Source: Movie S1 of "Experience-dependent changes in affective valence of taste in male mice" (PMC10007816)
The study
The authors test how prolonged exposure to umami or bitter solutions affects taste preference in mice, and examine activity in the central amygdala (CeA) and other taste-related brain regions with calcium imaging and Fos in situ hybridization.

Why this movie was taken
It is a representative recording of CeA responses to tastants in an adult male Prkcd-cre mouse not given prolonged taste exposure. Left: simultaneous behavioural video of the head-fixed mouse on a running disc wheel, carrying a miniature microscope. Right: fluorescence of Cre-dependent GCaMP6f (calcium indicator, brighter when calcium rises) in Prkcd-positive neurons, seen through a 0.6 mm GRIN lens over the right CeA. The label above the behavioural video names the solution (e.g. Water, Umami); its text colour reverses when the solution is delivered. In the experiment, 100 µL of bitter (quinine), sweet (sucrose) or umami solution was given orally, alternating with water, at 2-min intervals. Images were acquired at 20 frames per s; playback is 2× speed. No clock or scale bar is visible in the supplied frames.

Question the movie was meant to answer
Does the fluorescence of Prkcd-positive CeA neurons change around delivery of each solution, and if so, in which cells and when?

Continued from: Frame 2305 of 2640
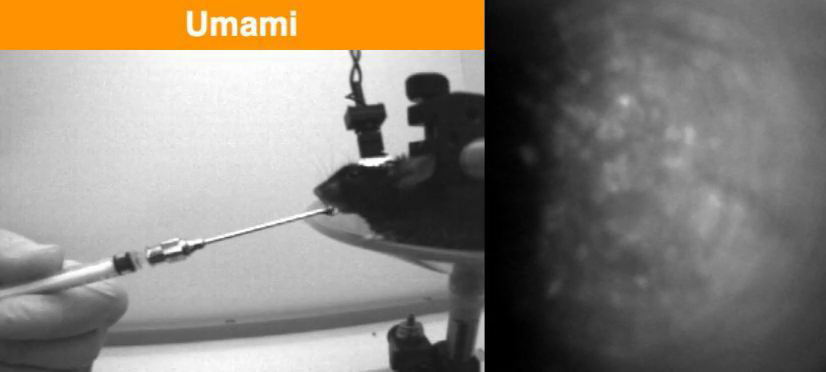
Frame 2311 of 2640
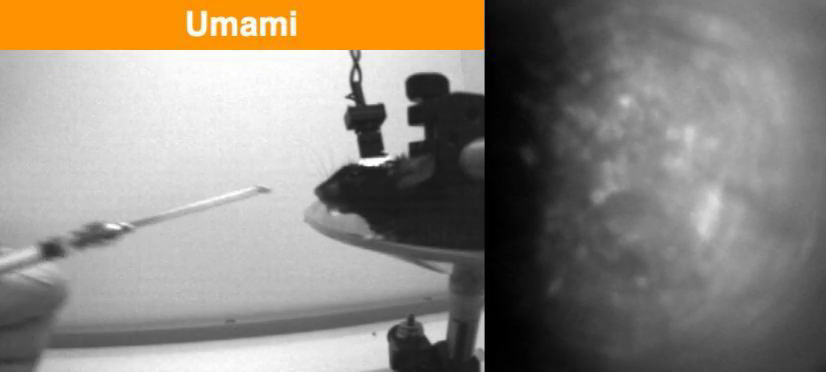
The Prkcd population brightens abruptly as the needle leaves the mouth, adding a sharp, widespread step to the local rise after umami delivery. GCaMP6f in the patch beside the central somata jumps to nearly 60% above rest, now an elongated bright area that could be one blurred neuron with its process or several overlapping cells. A small soma across the population rises by a similar amount, and the haze lifts almost the whole field by about 20%. The brightest soma and isolated edge cell gain nothing beyond that haze, so illumination did not simply increase.

The whole step takes only six movie frames, about 0.3 s at one 20-Hz acquisition per frame, fast enough for GCaMP6f to follow a new burst. Tissue displacement is tiny and the mouse's body is still, so brain movement is a poor explanation. The diffuse light probably comes from neuropil and from cells out of focus.

Withdrawal was also followed by a gain after water, in the patch, and by a brief field-wide surge about half a second after quinine, but not after sucrose. Removing the needle may therefore contribute, but it does not act reliably alone. Umami, swallowing or arousal could add drive.

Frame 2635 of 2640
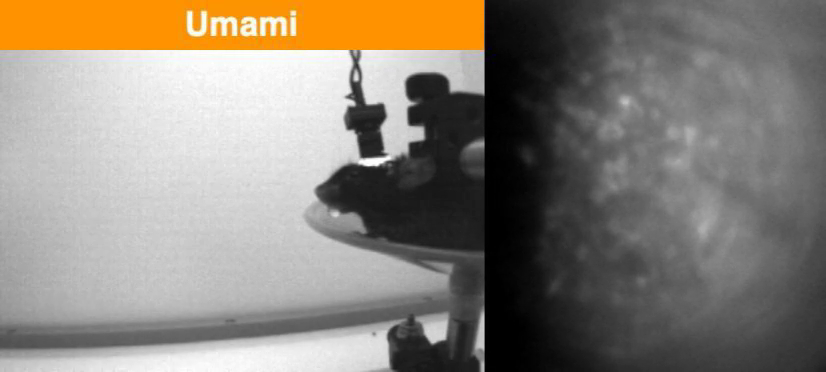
Umami delivery is followed by the largest response in the recording, a surge across the Prkcd population that peaks after the needle has gone. About 1.3 s after withdrawal (at one 20-Hz acquisition per movie frame) the field as a whole is some 40% above rest, the elongated patch over 80% and the small soma opposite it about double, with the brightest spots clipped. A soma beside the paired cells and a far arc of light join. The brightest soma and isolated edge cell gain nothing beyond the haze and the tissue hardly moves, so neither lamp nor focus explains it; many processes and out-of-focus cells probably fired together. The field halves within about half a second, the patch more slowly, and a weaker wave returns some 5 s later.

Then two somata on the opposite side fire, one doubling, while the mouse is still; they fade over a few seconds, and little residue remains by now. A drop hangs under the mouth throughout, so contact with fluid cannot be separated from umami taste.

The edge neuron, second soma and small late-firing soma seen with other solutions show little or no distinct burst here. Partly different groups are recruited each time, but one trial per solution does not show taste tuning.

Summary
Taste, touch and visceral signals reach Prkcd-positive CeA neurons indirectly, largely through parabrachial and insular inputs, and these mostly GABAergic cells inhibit CeA neighbours and downstream targets (known from other work). Here small groups, and twice a wide part of the field, brightened over a stable background of somata. With water, a patch beside the central somata rose at needle contact and again after expulsion (by 301), then scattered somata burst in turn (307–651). Before quinine, a group near the brightest soma fired before the needle touched the mouse (821–841). Quinine was followed by staggered firing of an edge neuron with its processes, a second soma and a cluster (931–961), a brief field-wide surge at withdrawal (976) and decay by 1291. In the sucrose trial the edge neuron fired with no needle present (1441) and again before expulsion (1536); the second soma and cluster joined weakly around delivery, two margin somata flashed (1621), and a small late soma fired repeatedly (1646–1830). After umami, the patch rose, the whole field stepped up at withdrawal (2311) and peaked about 40% above rest (2336), with a weaker wave at 2446. The trials are spliced, so intervals across cuts are not biological time.

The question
Yes, fluorescence changes around every delivery, but the movie does not establish taste tuning. Cells can be followed by position across trials. The patch responds at contact and after delivery with water and umami. The edge neuron, second soma and cluster respond most strongly and longest with quinine (931–1061), yet the second soma and cluster also respond weakly to water and sucrose, and the edge neuron fires before sucrose. The small late soma fires after water (341, 421, 651), quinine (1181) and sucrose, but shows no distinct burst after umami. Umami gives the largest and broadest rise (2311–2361), mostly diffuse light from neuropil or out-of-focus cells, plus a few distinct somata. The brightest soma and isolated edge cell change little beyond that haze. Lateral tissue movement stays below half a pixel, so it explains little; axial defocus is not excluded. There is one trial per solution, and fluid, touch and swallowing accompany each. Registered traces over repeated trials are needed.

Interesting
1. Some Prkcd neurons fire before taste and even before touch. The group near the brightest soma rose before quinine while the mouse was still and the needle off its face (821–831), and weakly on the umami approach (2171). It also fired with no needle (1811–1921), so anticipation and spontaneous bursts both fit. I am confident in the timing, not the cause. Sham approaches with the hand hidden, repeated many times, would test this.

2. The edge neuron recruited after quinine is very probably the same cell that fired in the sucrose trial at 1441 and 1536: soma and branching process coincide. It is therefore not a purely bitter cell, although its plateau of several seconds occurred only with quinine. It may encode salience or arousal, with bitter taste prolonging it. Randomised repeated deliveries with jaw-muscle and pupil recordings could resolve this.

3. Umami was followed by a field-wide surge that began as the needle left and peaked over a second later (2311–2341), with a drop still hanging at the mouth. A smaller surge followed quinine withdrawal (976), none sucrose. I am confident that it is not tissue shift or lamp change, less sure whether it reflects umami, the end of contact or arousal. Dry-needle withdrawals, and umami given through a fixed spout, would separate these.

